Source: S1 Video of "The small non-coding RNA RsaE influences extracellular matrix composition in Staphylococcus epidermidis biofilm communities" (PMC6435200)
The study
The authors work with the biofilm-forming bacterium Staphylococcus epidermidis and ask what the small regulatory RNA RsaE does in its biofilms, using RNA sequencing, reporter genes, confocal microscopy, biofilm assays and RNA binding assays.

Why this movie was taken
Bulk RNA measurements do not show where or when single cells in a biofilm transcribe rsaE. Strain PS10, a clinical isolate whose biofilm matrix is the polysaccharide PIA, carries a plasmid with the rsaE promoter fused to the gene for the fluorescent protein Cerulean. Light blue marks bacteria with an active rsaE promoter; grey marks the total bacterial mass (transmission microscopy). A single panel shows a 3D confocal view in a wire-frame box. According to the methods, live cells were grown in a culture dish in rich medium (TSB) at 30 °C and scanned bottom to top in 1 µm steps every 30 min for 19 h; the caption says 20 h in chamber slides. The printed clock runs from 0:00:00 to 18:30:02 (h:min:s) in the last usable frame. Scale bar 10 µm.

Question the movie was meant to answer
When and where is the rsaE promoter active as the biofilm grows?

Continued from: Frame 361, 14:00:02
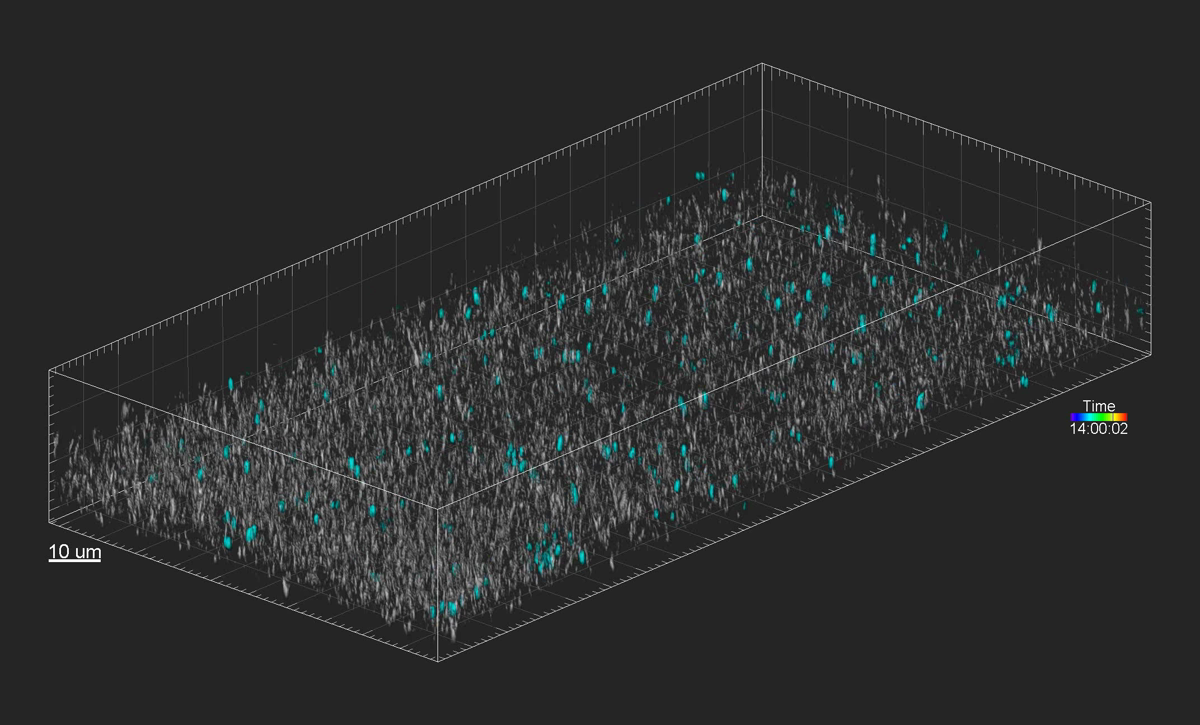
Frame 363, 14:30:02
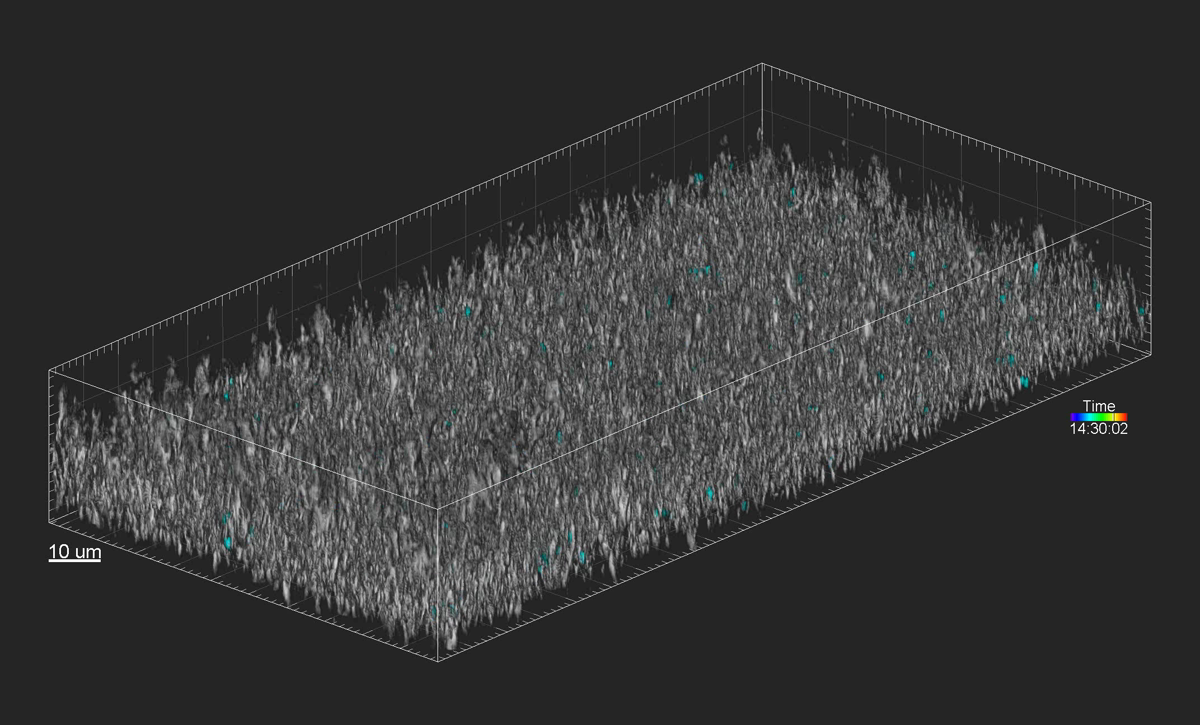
The rsaE-active population has not shut down, although visible Cerulean-positive spots fall by about two thirds, from about 170 to roughly fifty, most of them faint or reduced to fragments. The companion recording of the same scan, without bacterial mass in front, shows no such loss: most positives visible there at 14:00, more than four in five, are still in their places, and the mid-lawn row is as bright as before. The drop here is therefore masking. The total bacterial signal more than doubles at the same time, closing every gap and reaching about 5 µm higher around the margins, and survivors sit where they were: the pair near the far corner, single cells along the near long side, and a short row in the far half. The cluster behind the near corner shows only a few spots.

This surge far exceeds what division could produce, and the extracellular DNA layer in the companion does not jump or shift. Settling of suspended cells may contribute, and growth may have thickened the biofilm over preceding hours, but much of the jump is probably regained transmission contrast. Neither an abrupt growth burst nor a falling active fraction can be concluded from this scan.

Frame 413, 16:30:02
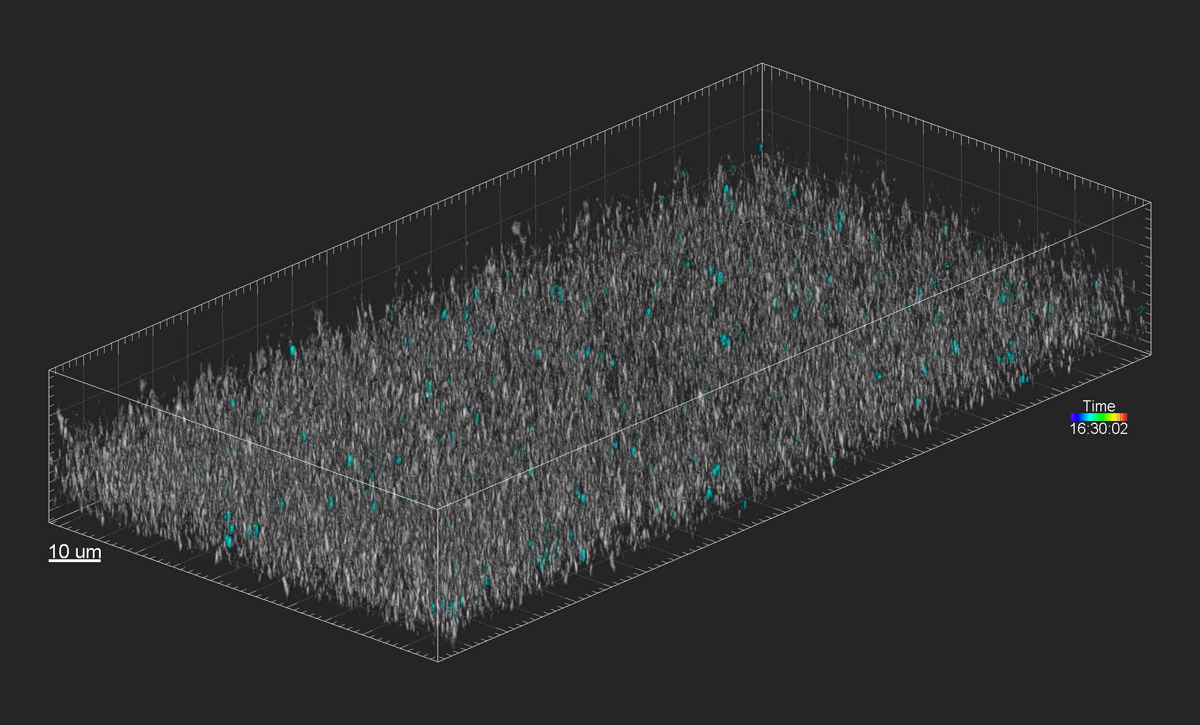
The rsaE-active population stays in place behind a fluctuating bacterial signal: visible Cerulean-positive spots recover to about 105 by 15:00, fall to sixty or seventy through 15:30-16:00, then return to about 115 by 16:30. They drop when the grey mass is dense and recover when it thins, whereas the companion recording stays at about 70 to 75 throughout, which confirms masking. Switching the promoter off and on could hardly restore so many anchored cells at their old places, including the near-corner row, the group on the near short side and cells along the near long side.

Some change is probably real. Near the long near side, a second bright positive appears by 16:00 about 5 µm from a single bright cell, and both remain at 16:30. That is too far for fresh daughters, so local switching, unmasking or an arriving cell is likelier. Traffic also continues, as a bright group in the far half at 15:00 is gone by 15:30.

Positives remain below the 150 to 170 counted between 10:30 and 14:00, but the grey mass is still denser than then. They are still scattered among negative neighbours. After 16 h, rsaE-active or previously active cells persist as a minority, with no general activation as the biofilm ages.

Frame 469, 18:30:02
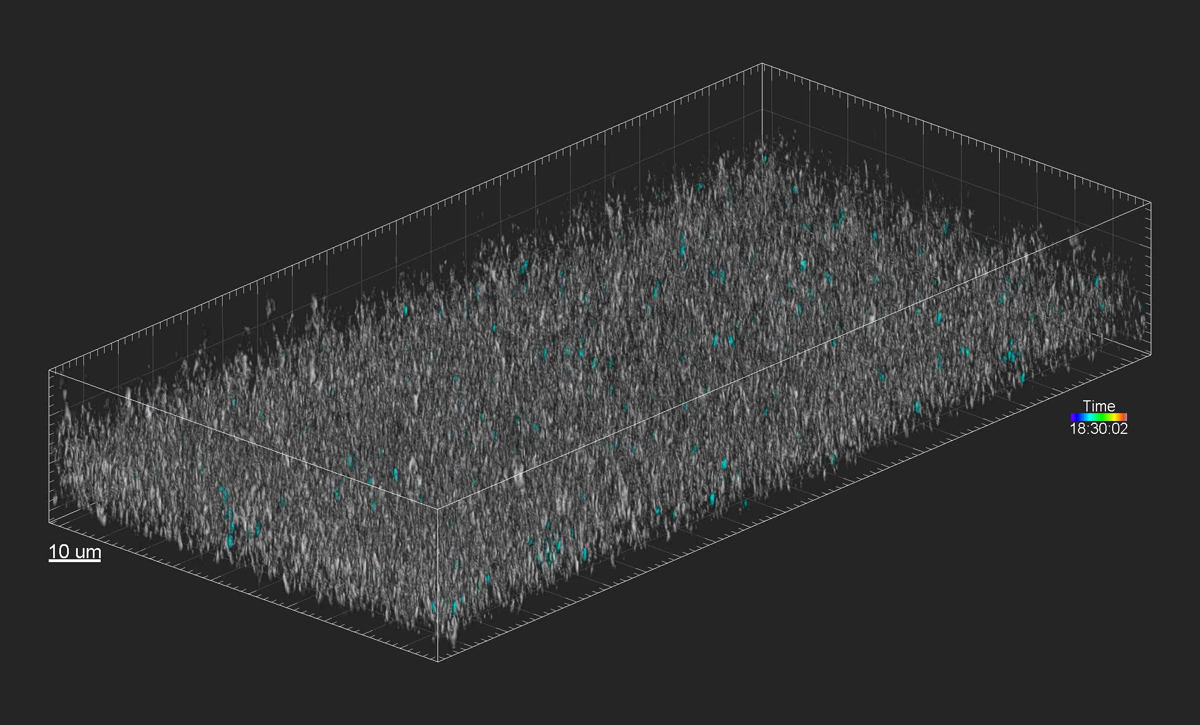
The rsaE-active cells remain a scattered, mostly anchored minority to the end of the record. Visible Cerulean-positive spots rise to about 140 as the grey mass thins at 17:30, then fall to about a hundred in the denser scans at 18:00 and 18:30, while the companion recording stays level, so masking again explains most of the swing. The mid-lawn row is still in place, as are the near-corner row and the cluster behind it.

The short string of positives beside the near short side keeps the same arrangement from 16:30 on, with at most one more spot plain beyond its inner end by 18:30. Such stability suggests little division or strong cohesion in this group. A compact positive cluster that appeared near the long near side at 17:00 has gone by 17:30, so turnover continues.

Across the movie, rsaE activity starts sporadically, becomes more common as the lawn builds up over roughly the first 8 h, and then persists without a lasting zone or population-wide activation. Such mosaic expression fits cell-to-cell variability in regulation, but its trigger and function are not shown.

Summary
Staphylococcus epidermidis builds its biofilm here by settling, dividing and sticking, probably with help from PIA, which is unlabelled. From about 1:00 to 5:00, sparse cells and clumps became a nearly closed lawn. Cover rose too fast for division alone, so settling probably contributed, and some clumps came and went. Between 2:30 and 5:00 the layer was still being reworked: only about one positive in ten kept its place per half hour, against two in five by 6:00 and seven to eight in ten from 9:00 to 14:00. Later swings in grey mass probably reflect mostly transmission contrast, because anchored cells stayed in place through them; the lawn's apparent gain of about 5 µm in height at 14:30 is therefore also uncertain.

The rsaE promoter was, or had been, active in a scattered minority throughout. Visible positive spots rose from about five to sixty by 3:00 and nearly a hundred by 6:00, then reached about 150 to 170 between 10:30 and 14:00. The companion recording of the same field, which shows extracellular DNA instead of bacterial mass, had over a hundred at 6:30 and nearly 120 at 7:30. It showed no loss at 14:30, so that drop was masking by dense grey signal. RsaE affects central metabolism in S. aureus (PMC4409812), but no metabolic effect is visible here.

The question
The movie answers this partly. Where: rsaE activity is in single cells and small groups. Most early positives lay in the sparser far half (about four in five at 2:30-3:00), but many of these were mobile; later they are spread through the lawn with no strong preference for centre or edge (6:30, 12:30). When: positives exist from 0:00, and their number rises most during lawn formation, up to about 7:30. The apparent step between 7:30 and 9:00, from about 85 to 140, is largely unmasking, because the companion recording stays near 115 to 120. After about 10:30 there is no clear further rise. Whether the active fraction rises is unresolved because total cells cannot be counted reliably; positives never exceed a few in a hundred visible bacteria in the closed lawn. Cerulean's lag and probable stability also hide when the promoter turns on or off.

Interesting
1. Positive groups, such as the cluster behind the near corner, persist for hours among negative cells. This could mean heritable expression, inherited Cerulean or uneven plasmid retention. Persistence is fairly sure; the cause is not. A constitutive second reporter on the same plasmid, an unstable Cerulean and lineage tracking would separate these.

2. Many resident groups barely enlarge, as between 12:30 and 14:00. rsaE-active cells may divide slowly, or they may shed daughters. Confidence is low. Single-cell growth rates in microfluidic chambers, with and without rsaE, would test this.

3. Compact positive groups appear or vanish within half an hour, including after the lawn closes (branched group at 11:30, gone by 12:00). Labelled clumps may move between biofilm sites. Their turnover is fairly sure, but transport is only probable, and no preference for rsaE-active cells is shown. Minute-scale imaging under flow, with a constitutive marker in all cells, would test both.

